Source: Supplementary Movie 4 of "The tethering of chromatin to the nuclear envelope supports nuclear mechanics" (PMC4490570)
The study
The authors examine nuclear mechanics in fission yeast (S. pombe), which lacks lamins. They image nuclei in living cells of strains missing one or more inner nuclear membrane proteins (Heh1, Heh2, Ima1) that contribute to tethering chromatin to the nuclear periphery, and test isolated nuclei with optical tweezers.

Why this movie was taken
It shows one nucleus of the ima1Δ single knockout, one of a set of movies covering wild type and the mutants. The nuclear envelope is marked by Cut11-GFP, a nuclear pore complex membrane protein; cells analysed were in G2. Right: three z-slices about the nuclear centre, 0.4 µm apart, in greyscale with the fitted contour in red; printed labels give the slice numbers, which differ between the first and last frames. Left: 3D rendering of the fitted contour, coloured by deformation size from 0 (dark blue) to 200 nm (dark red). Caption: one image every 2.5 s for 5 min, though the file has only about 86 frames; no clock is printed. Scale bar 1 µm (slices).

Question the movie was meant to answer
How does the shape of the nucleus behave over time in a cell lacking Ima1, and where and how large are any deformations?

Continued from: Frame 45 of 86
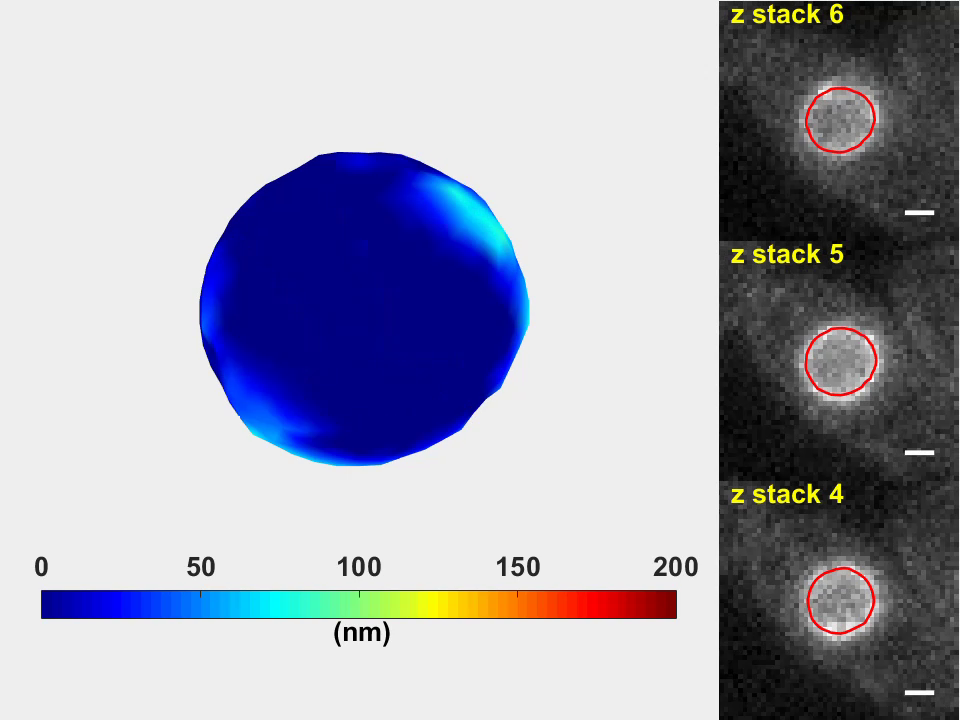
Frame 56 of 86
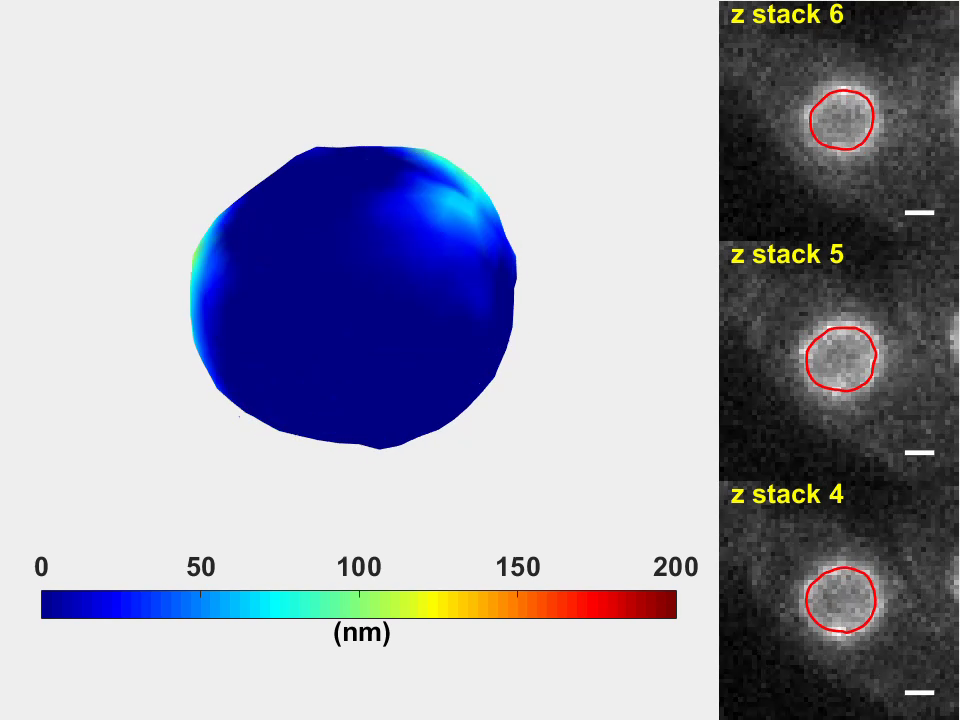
The ima1Δ nucleus swells and relaxes repeatedly on the flank facing the neighbouring cell over these roughly 30 to 40 s, without forming a sustained bulge. That flank, about 70 to 100° around the envelope from the first bulge, is raised in nearly every image, usually by about 55 to 80 nm. In four separate images it jumps to about 95 to 135 nm, and each time it drops again in the next one. Slice numbers are unchanged.

The far flank joins three of these jumps, rising to about 90 to 105 nm and falling back within one image, and it is raised again by about 90 to 110 nm at the end. The two swellings are sometimes directly opposite and sometimes only about 130° apart, so pure elongation does not explain them. The Cut11-marked outline nevertheless stays about 5 to 10% longer than wide, with its long axis across the cell, so the stretch is a lasting state and the jumps are flicker on top of it.

Recurrence at one place strengthens the case for a favoured load site, such as a microtubule attachment, or a locally softer envelope, though bias in the fit could also recur there. Jumps of 40 to 50 nm between images are well below one camera pixel, so their exact heights may be partly fitting noise.

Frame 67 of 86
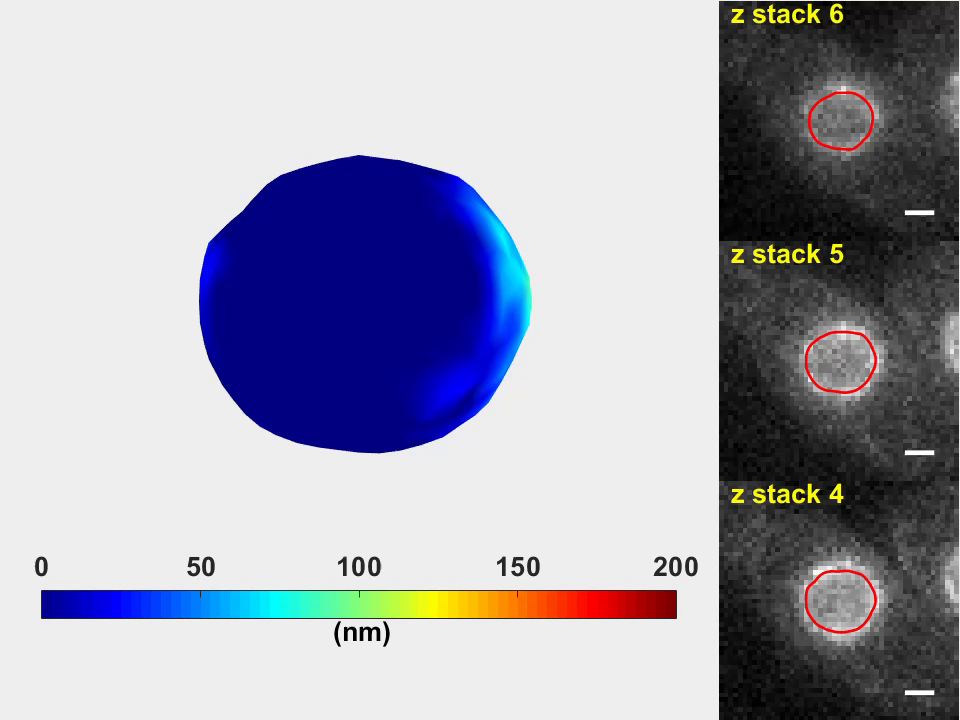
The ima1Δ nucleus makes one more two-sided swelling, relaxes to its roundest shapes and then deforms again on the flank facing the neighbouring cell. At first that flank rises to about 120 nm while the far flank from my last note is still near 95 nm. One image later both have fallen to about 60 to 70 nm, and the far flank is gone in the next. The far rise therefore lasted about three images, so single-image noise is a poorer explanation than for the earlier jumps.

The flank facing the neighbouring cell flickers downward, and in two images near mid-interval almost all the visible surface lies below about 25 to 40 nm. That near-complete loss argues against a constant fitting error there, and again shows elastic recovery without Ima1. The same flank then rebuilds to about 80 nm within two images and holds for three, while its crest ends about 40° further around. The Cut11-marked outline, nearly circular in some mid-interval slices, ends about 10% longer than wide toward the new crest, with slice numbers unchanged.

Intermittent microtubule pushing at a shifting angle would fit, though nuclear rotation or a softer region under varying load could do the same. Height remains below one pixel.

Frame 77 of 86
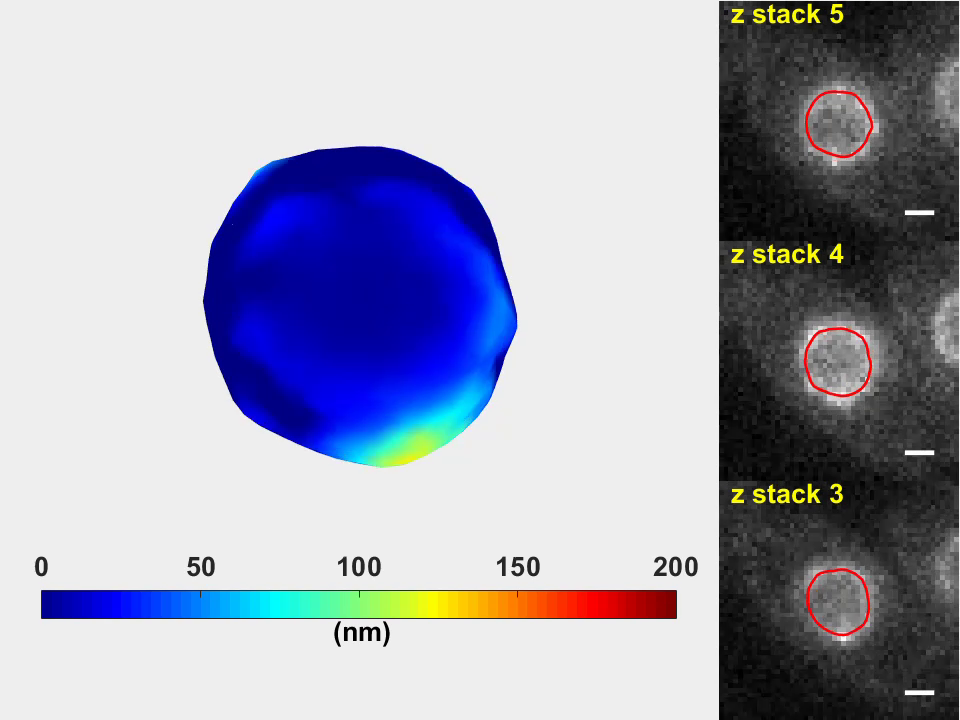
The ima1Δ nucleus redistributes its deformation over roughly 25 to 35 s instead of building on the crest in my last note. That crest holds near 85 to 100 nm for three images, then falls to about 40 nm, and one image later the opposite flank rises to about 80 nm. The opposite swelling drops to about 55 nm by the next image, again pointing to quick recoil without Ima1. It returns higher on that flank at about 90 nm just as the central slice changes from 5 to 4, so depth drift could contribute.

The surface then almost flattens before a new swelling reaches about 120 nm roughly 70° around the envelope from the earlier crest, with no further slice change. The nucleus also loses the elongation across the cell that had lasted through the preceding minutes. Several sites swelling in turn weakens the case for one soft patch and fits intermittent microtubule pushing from changing directions, though nuclear rotation is possible. The new peak appears in one image, beside a bright spot in the Cut11-marked rim that could bias the fit, so it remains tentative.

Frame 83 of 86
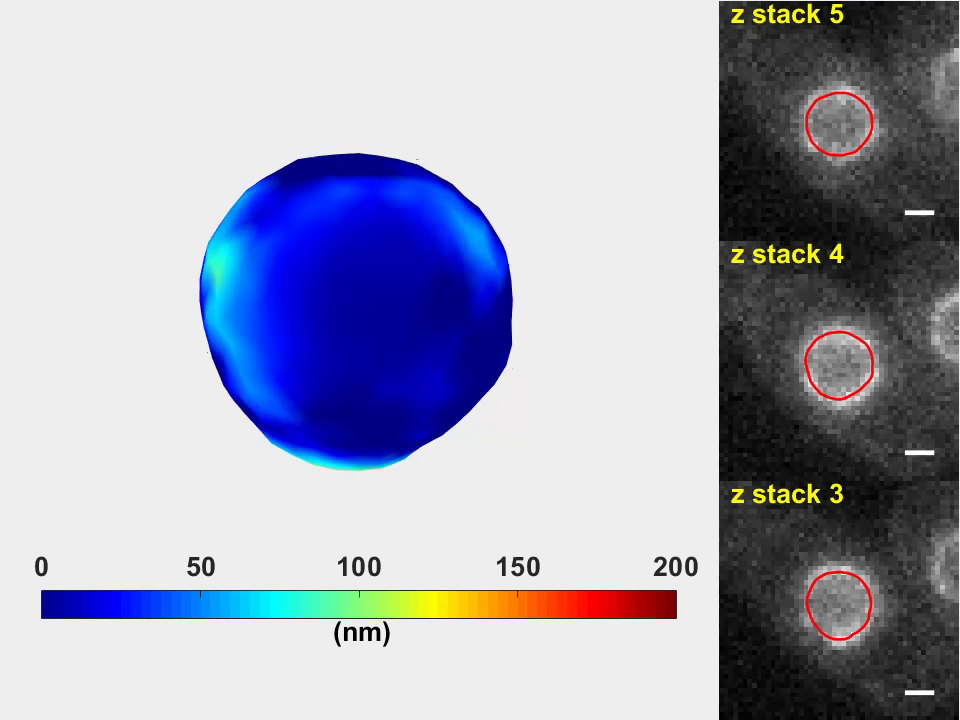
The ima1Δ nucleus loses its newest swelling and then only flickers, with no sustained bulge over these roughly 15 to 20 s. The swelling drops from about 120 to 70 nm in one image and is mostly gone in the next, another quick recoil without Ima1.

After that, low swellings of about 50 to 100 nm come and go on several flanks. One is a broad arc beside the last peak, which largely flattens in the next image. Another, a sharper corner on that side, is replaced one image later by a patch of about 90 nm on the far flank. The Cut11-marked rim ends nearly circular, with slice numbers unchanged.

Such switching is faster than the minute-long pushes known for fission yeast microtubules, so I leaned too heavily on pushing from changing directions in my last note. Small envelope fluctuations or sub-pixel fitting noise explain this phase at least as well, whereas the large, lasting first bulge still calls for sustained load.

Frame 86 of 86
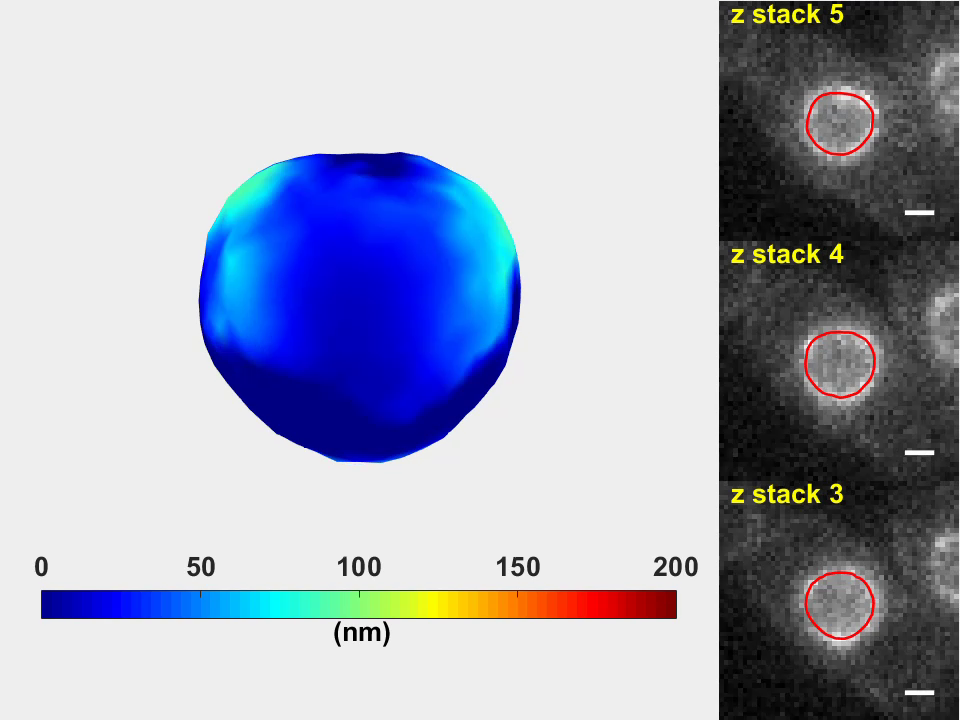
The ima1Δ nucleus ends the movie mildly deformed, with two raised flanks and no new sustained bulge. Over these last 7 to 10 s, a swelling of about 80 nm disappears within one image. One flank holds at about 80 to 90 nm, although its crest shifts, while the flank across from it climbs from about 50 to 105 nm and then spreads into a broad rise of about 75 to 85 nm. The Cut11-marked outline widens slightly between them, with slice numbers unchanged, so mild stretching of the whole nucleus is possible. The final crests are not directly opposite, though, and a bright spot on the rim beside the flattened stretch between them could bias the fit.

Across the movie, this nucleus carries one large, lasting bulge, then recoils and fluctuates mostly below 100 to 120 nm. The remaining tethers, chromatin and membrane tension probably suffice for that recovery. A wild-type nucleus filmed the same way also raises a bulge, up to about 185 nm and above 100 nm for about eight images, so bulging does not require loss of Ima1. The bulge here is higher and lasts longer, but one nucleus of each strain cannot show that losing Ima1 is the reason.

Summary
The fission yeast nucleus lacks a lamina. From other work, its envelope is supported by chromatin tethered through inner membrane proteins, including Ima1, and is pushed by microtubules (PMC6829894). Without a printed clock, times assume 2.5 to 3.5 s per image.

This ima1Δ nucleus starts with a local bulge at or beyond the 200 nm scale limit, pointing roughly along the cell. The bulge lasts about 25 to 40 s, then falls to about 115 nm within 5 to 7 s, while the opposite side, which had already begun to rise, swells to about 155 to 185 nm. A cap of about 140 nm returns at roughly 40 to 55 s, and deformation declines until the nucleus is briefly round at about 70 to 95 s. Later swellings mostly stay below 120 nm and flicker from image to image, with single-image peaks of about 150 nm (at a slice change) and 135 nm. The outline stays 5 to 10% longer than wide, first along the cell and later across it. It becomes round again near frames 61 to 63, elongates, and loses that elongation by about frame 76. Remaining tethers, chromatin and membrane tension probably provide the recoil; sustained microtubule pushing could explain the first bulge.

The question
The movie answers how this nucleus behaves. It fluctuates locally and reversibly: one large bulge (frames 1 to about 11, at least 200 nm on one shoulder), relaxation (frames 12 to 28), then smaller swellings (frames 29 to 86). The later swellings do not recur at the first site. The favoured crest moves around the envelope, about 40° from the first bulge by frame 29, 70° by frame 39 and 110° by frame 67, with a partner often raised on the far side. The first bulge is clipped by the scale, and most later heights lie below one camera pixel.

Whether Ima1 loss matters is not settled here. The wild-type nucleus of the same set also bulges, to about 185 nm, and its median peak height is about 70 nm, against about 85 nm here and about 105 nm in the heh1Δ and heh2Δ nuclei. These are single nuclei. A review reports that mutants lacking these tethers recover more slowly, with the most pronounced and lasting deformations in the heh1Δ ima1Δ double mutant (lem2Δ ima1Δ in its naming; PMC6829894); this nucleus alone cannot test that.

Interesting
1. The first bulge collapses quickly, then loses its residue more slowly (frames 11 to 15). This could mean elastic recoil followed by viscous relaxation, or stepwise unloading. I am fairly sure of the collapse, much less of two phases. Faster imaging with labelled microtubules, with and without the depolymerising drug MBC, would test it.

2. The long axis of the nucleus turns from near the cell's length (frames 1 to 15) to across it (about frames 23 to 72). The turn is clear in all three slices. The Cut11 pattern turned only about 10° up to frame 24, so a shifting load fits better than whole-nucleus rotation, but depth drift makes this uncertain. Pushes on the cell tips should not stretch a nucleus crosswise. A labelled spindle pole body together with labelled microtubules would separate a moving load from rotation, and fixed nuclei would show how much is fitting error.

3. The Cut11-marked rim is uneven, with bright spots beside some flattened or swollen stretches (frames 77 and 86). Pore clusters might alter local stiffness, or might only bias the fit. The unevenness is clear, the link weak. Correlating another pore protein with curvature measured from a separate membrane marker would test it.

